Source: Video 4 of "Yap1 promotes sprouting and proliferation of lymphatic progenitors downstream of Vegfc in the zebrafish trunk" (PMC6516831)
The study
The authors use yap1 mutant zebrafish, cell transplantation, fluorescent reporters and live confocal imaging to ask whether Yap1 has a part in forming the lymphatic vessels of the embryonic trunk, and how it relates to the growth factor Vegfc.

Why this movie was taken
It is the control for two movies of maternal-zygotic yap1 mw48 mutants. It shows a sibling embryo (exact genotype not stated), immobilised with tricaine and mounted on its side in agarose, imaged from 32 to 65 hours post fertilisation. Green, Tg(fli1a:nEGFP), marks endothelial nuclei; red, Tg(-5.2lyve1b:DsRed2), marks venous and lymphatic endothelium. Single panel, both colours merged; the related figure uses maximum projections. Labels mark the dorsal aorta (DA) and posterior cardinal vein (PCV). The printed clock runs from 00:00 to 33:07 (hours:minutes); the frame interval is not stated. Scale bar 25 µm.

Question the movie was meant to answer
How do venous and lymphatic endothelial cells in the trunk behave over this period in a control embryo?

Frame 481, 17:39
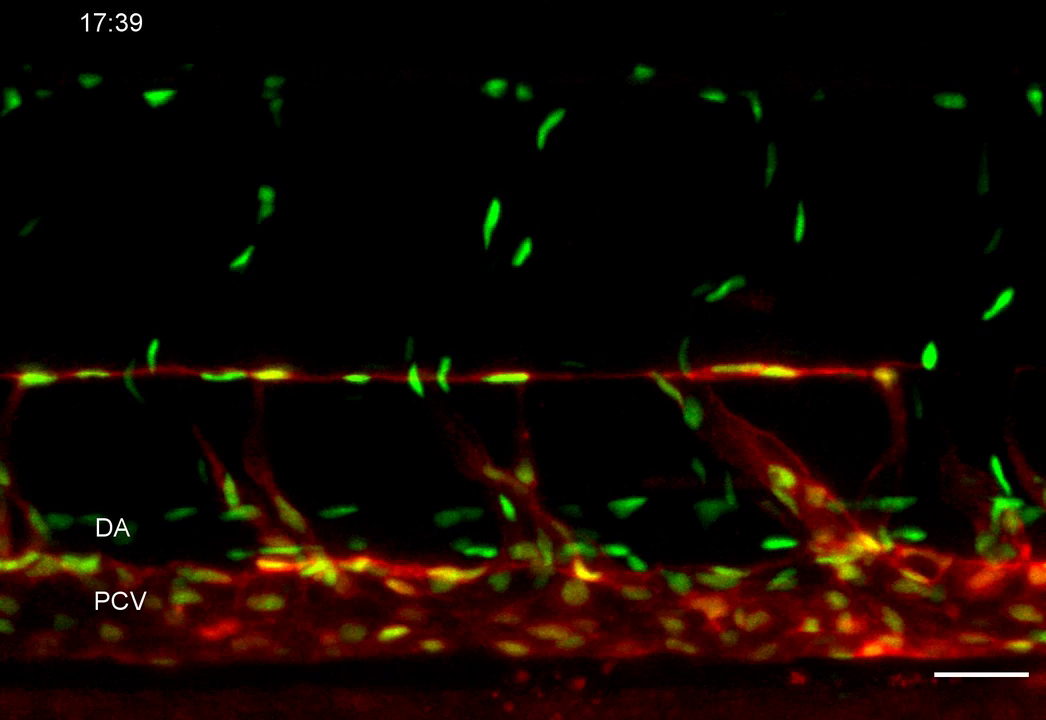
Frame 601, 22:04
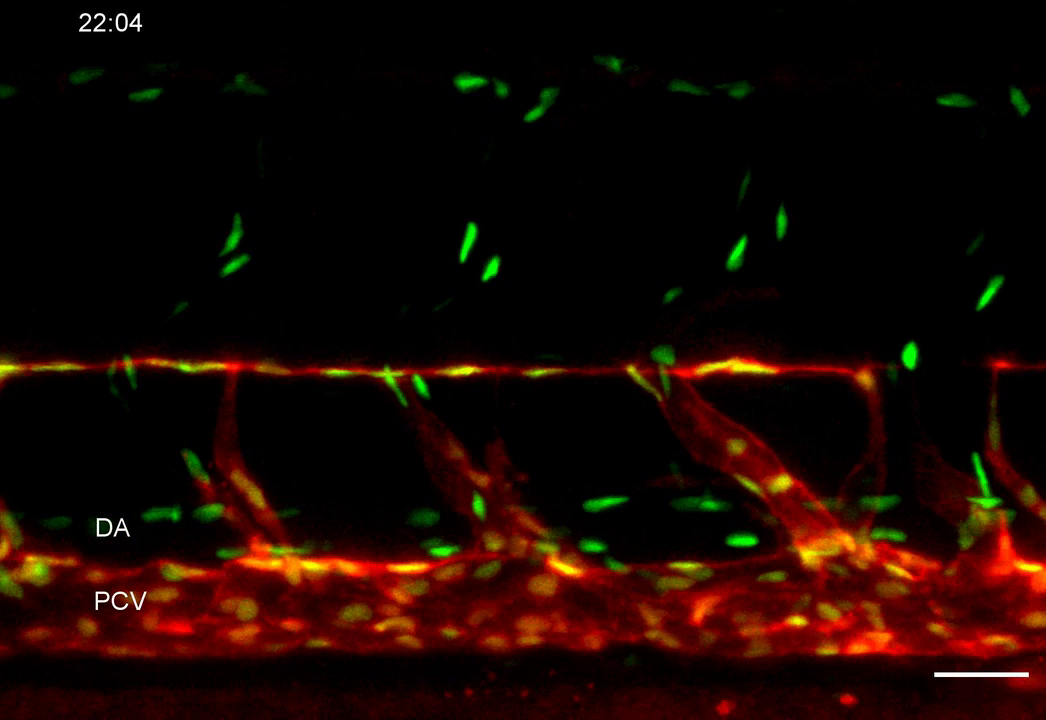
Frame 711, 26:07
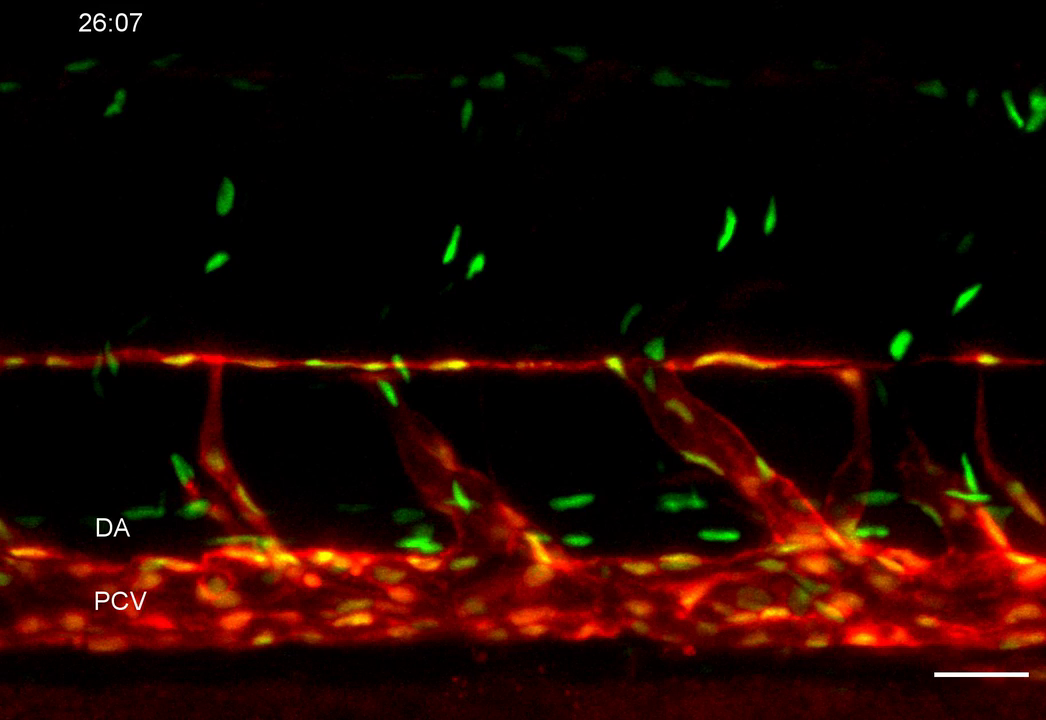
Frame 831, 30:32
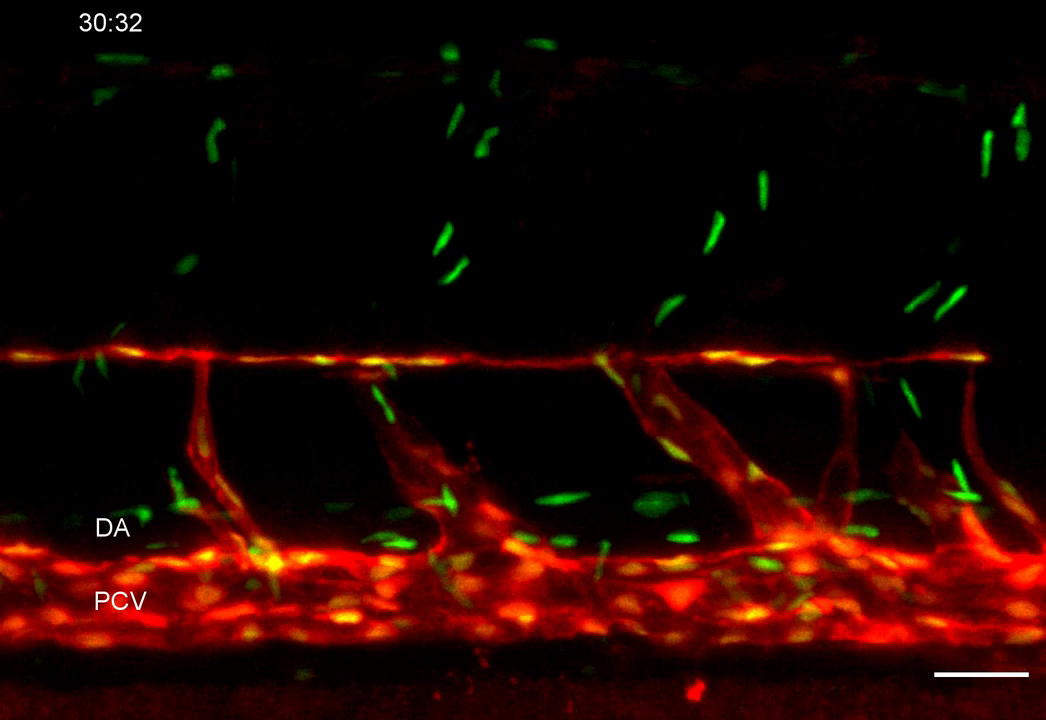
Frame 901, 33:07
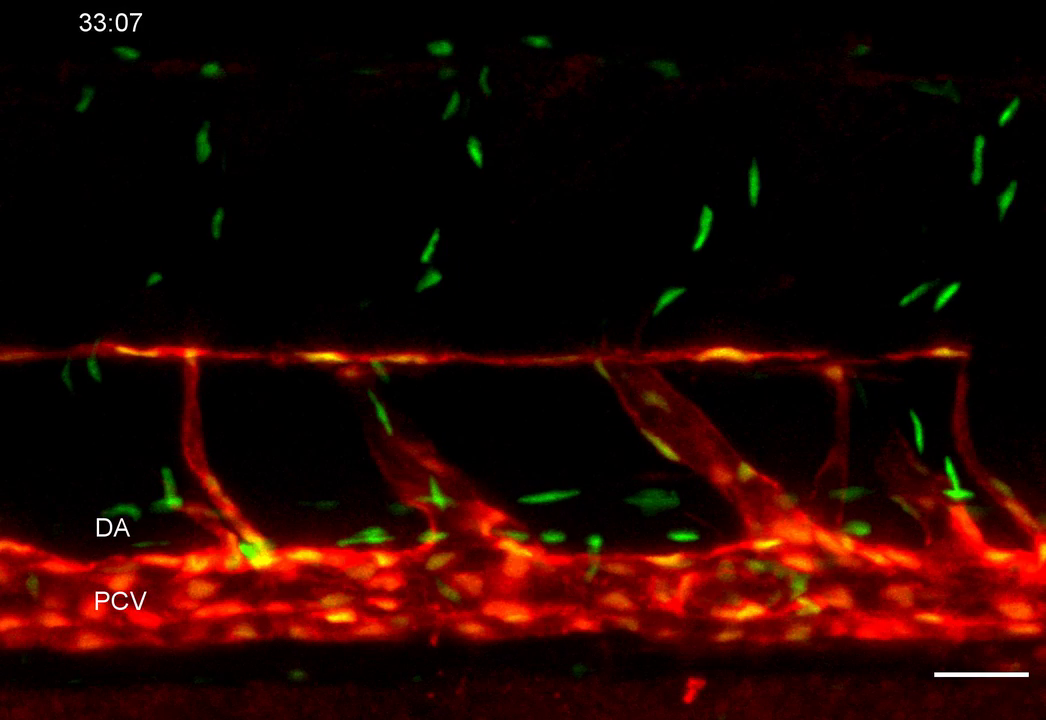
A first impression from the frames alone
EGFP-positive, lyve1b-poor cells sit in a pocket ringed by lyve1b-bright venous endothelium. Frames: from about 23:33, and clearly from 26:07, soft-edged EGFP cells with little DsRed lie within the vein. Some are round and some are elongated or branched. Lyve1b-bright cells form an oval outline around them that is still recognisable at 33:07. The EGFP cells change shape and position between frames, while most of the venous wall keeps flat, lyve1b-positive nuclei. Knowledge: fli1a reporters can also label some blood stem/progenitor and myeloid cells, these ages fall in the window when the aorta releases blood stem cells, and venous endothelium wraps around lodged stem cells in the caudal niche. Inference: these could be blood stem/progenitor cells or macrophages held by trunk venous endothelium, in an embryo being watched for lymphatics. Aortic-floor endothelium overlapping the vein in projection is the main alternative.

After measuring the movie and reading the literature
Green nuclei over a vein; pocket not distinctive
A small local group of green nuclei lacking the vein's red label lies over the trunk vein of one zebrafish embryo, but the flattened movie cannot show whether they are inside the vein, the pocket-like outline is one of several along it, and nothing identifies them as blood cells.

What cannot be tested comes first: this is a single maximum projection, so depth, lumen and cell identity are unknown. The claim of blood stem cells or macrophages held inside the vein therefore has no direct support.

What is seen: one nucleus, B, carries EGFP without DsRed of its own. Its green/red ratio is 0.88-0.99 against medians of 0.33-0.39, and red under it is no brighter than nearby, whereas a typical venous nucleus is about 50 grey levels brighter. It stays so to the end, changes from blunt to spindle-shaped, and shifts by only about 1-2 um in 8.1 h. The round cell A is ambiguous: ordinary green/red ratio but low red excess.

The pocket is present but not distinctive. Ten to fourteen enclosed dim areas occur per frame, with three or four others of at least 1500 px in frames 711-901 outside 851, and large ones in both mutant movies.

Several measurements go against an ordinary reading. Of 28 detections of green, no-red-excess nuclei in frames 681-901, 18 lie in the box round the oval, although these are repeats of a few nuclei. The dim area there enlarged between frames 651 and 751 and is centred near B in 901, while the visible outline puts B at its right end. The outline is visible at frame 571, but a faint nucleus is then already near B's place, so I cannot say which came first. B never turns DsRed-positive.

For the ordinary reading: thin DsRed-poor nuclei lie at two other places in this vein, one reaching above its roof. A similar spindle passes both tests in 5 of 5 sampled frames of Video 6. In Video 5 a spindle is visible and green-biased, but passes the two-part test in 0 of 5 frames. So the repeat is 1 of 2 movies, both mutants.

I favour a lyve1b-negative, fli1a-positive, probably endothelial nucleus on, beside or at the roof of the vein (57%), then a late-labelling venous cell (20%), myeloid (10%) or blood stem cell (10%). The aorta and gut artery lack lyve1:dsRed and endothelial cells bridge them, but that link is inferred; the posterior bridge starts after this movie ends.

The source paper does not discuss these cells; Figure 3H includes the region. What is left as new is a description of a few nuclei in one sibling embryo, with no mechanism.

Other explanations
Venous cell late to switch on lyve1b, or a dim wall nucleus: about 20% for B, the leading reading for A. For: DsRed builds up throughout (mean red 9 to 113). Against for B: ratio 2-3 times the median to the end.
Macrophage or other myeloid cell: about 10%. For: irregular outline in frames 691-711, no DsRed. Against: net shift only about 1-2 um in 8 h; no marker.
Blood stem/progenitor cell held by venous endothelium: about 10%. For: stays put, stays DsRed-poor, right age, clustering of DsRed-poor nuclei at the oval, stem cells reported to reside under the aorta. Against: outline not distinctive, late spindle shape, similar nuclei elsewhere. Order of events is unresolved: the outline is visible at frame 571, but a faint nucleus is already near B's place then.
Artefact: about 3%; saturation and bleed-through do not give a nucleus greener than nearly all its neighbours.
Separate question, the oval itself: uneven wall staining in projection is most likely; an intraluminal fold or pillar (about 10%; a check for the caudal plexus) is untested.

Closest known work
Nearest opened: PMC13511000, endothelial cells bridging aorta and gut artery, 38-58 hpf anteriorly and from about 71 hpf posteriorly. Same: endothelial cells between these vessels at neighbouring ages. Differs: no lyve1b reporter and no report, in the passages read, of nuclei over the mid-trunk vein. Left as new: only the seen view, one lyve1b-poor nucleus followed for 8 h over the vein with a few similar ones; no mechanism.
PMC4689221 (opened): gut vessels arise from the floor of the vein; aorta and gut artery lack lyve1:dsRed at 4 dpf. Differs: finds no aortic contribution.
PMC11986847 (opened): blood stem cells may stay in the niche under the aorta or pass through the vein. Differs: blood marker used; no venous pocket in the passages read.
PMC10706262 (opened): folds and pillars in the caudal vein plexus; other vessel.
PMC9524573 (opened, one passage): macrophage contact with blood stem cells; nothing on the trunk vein found.
PMC6105311, PMC5493593: search results only, not opened. Endothelial 'cuddling' in the caudal niche is from memory; the search did not return that paper.

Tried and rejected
A check failed. A check's track merged two nuclei and is not used for length or path. A check's counts are contaminated by aortic nuclei at the vein roof, so no counts over time are claimed. Dropped from the first version: that B is clearly outside the oval (a check disagrees); that the ring clearly predates B (a faint nucleus is present at 571); that such nuclei are not concentrated here (18 of 28 are); that both mutants confirm it (1 of 2 by the two-part test); and the count 8-13 dim areas per frame (it is 10-14).

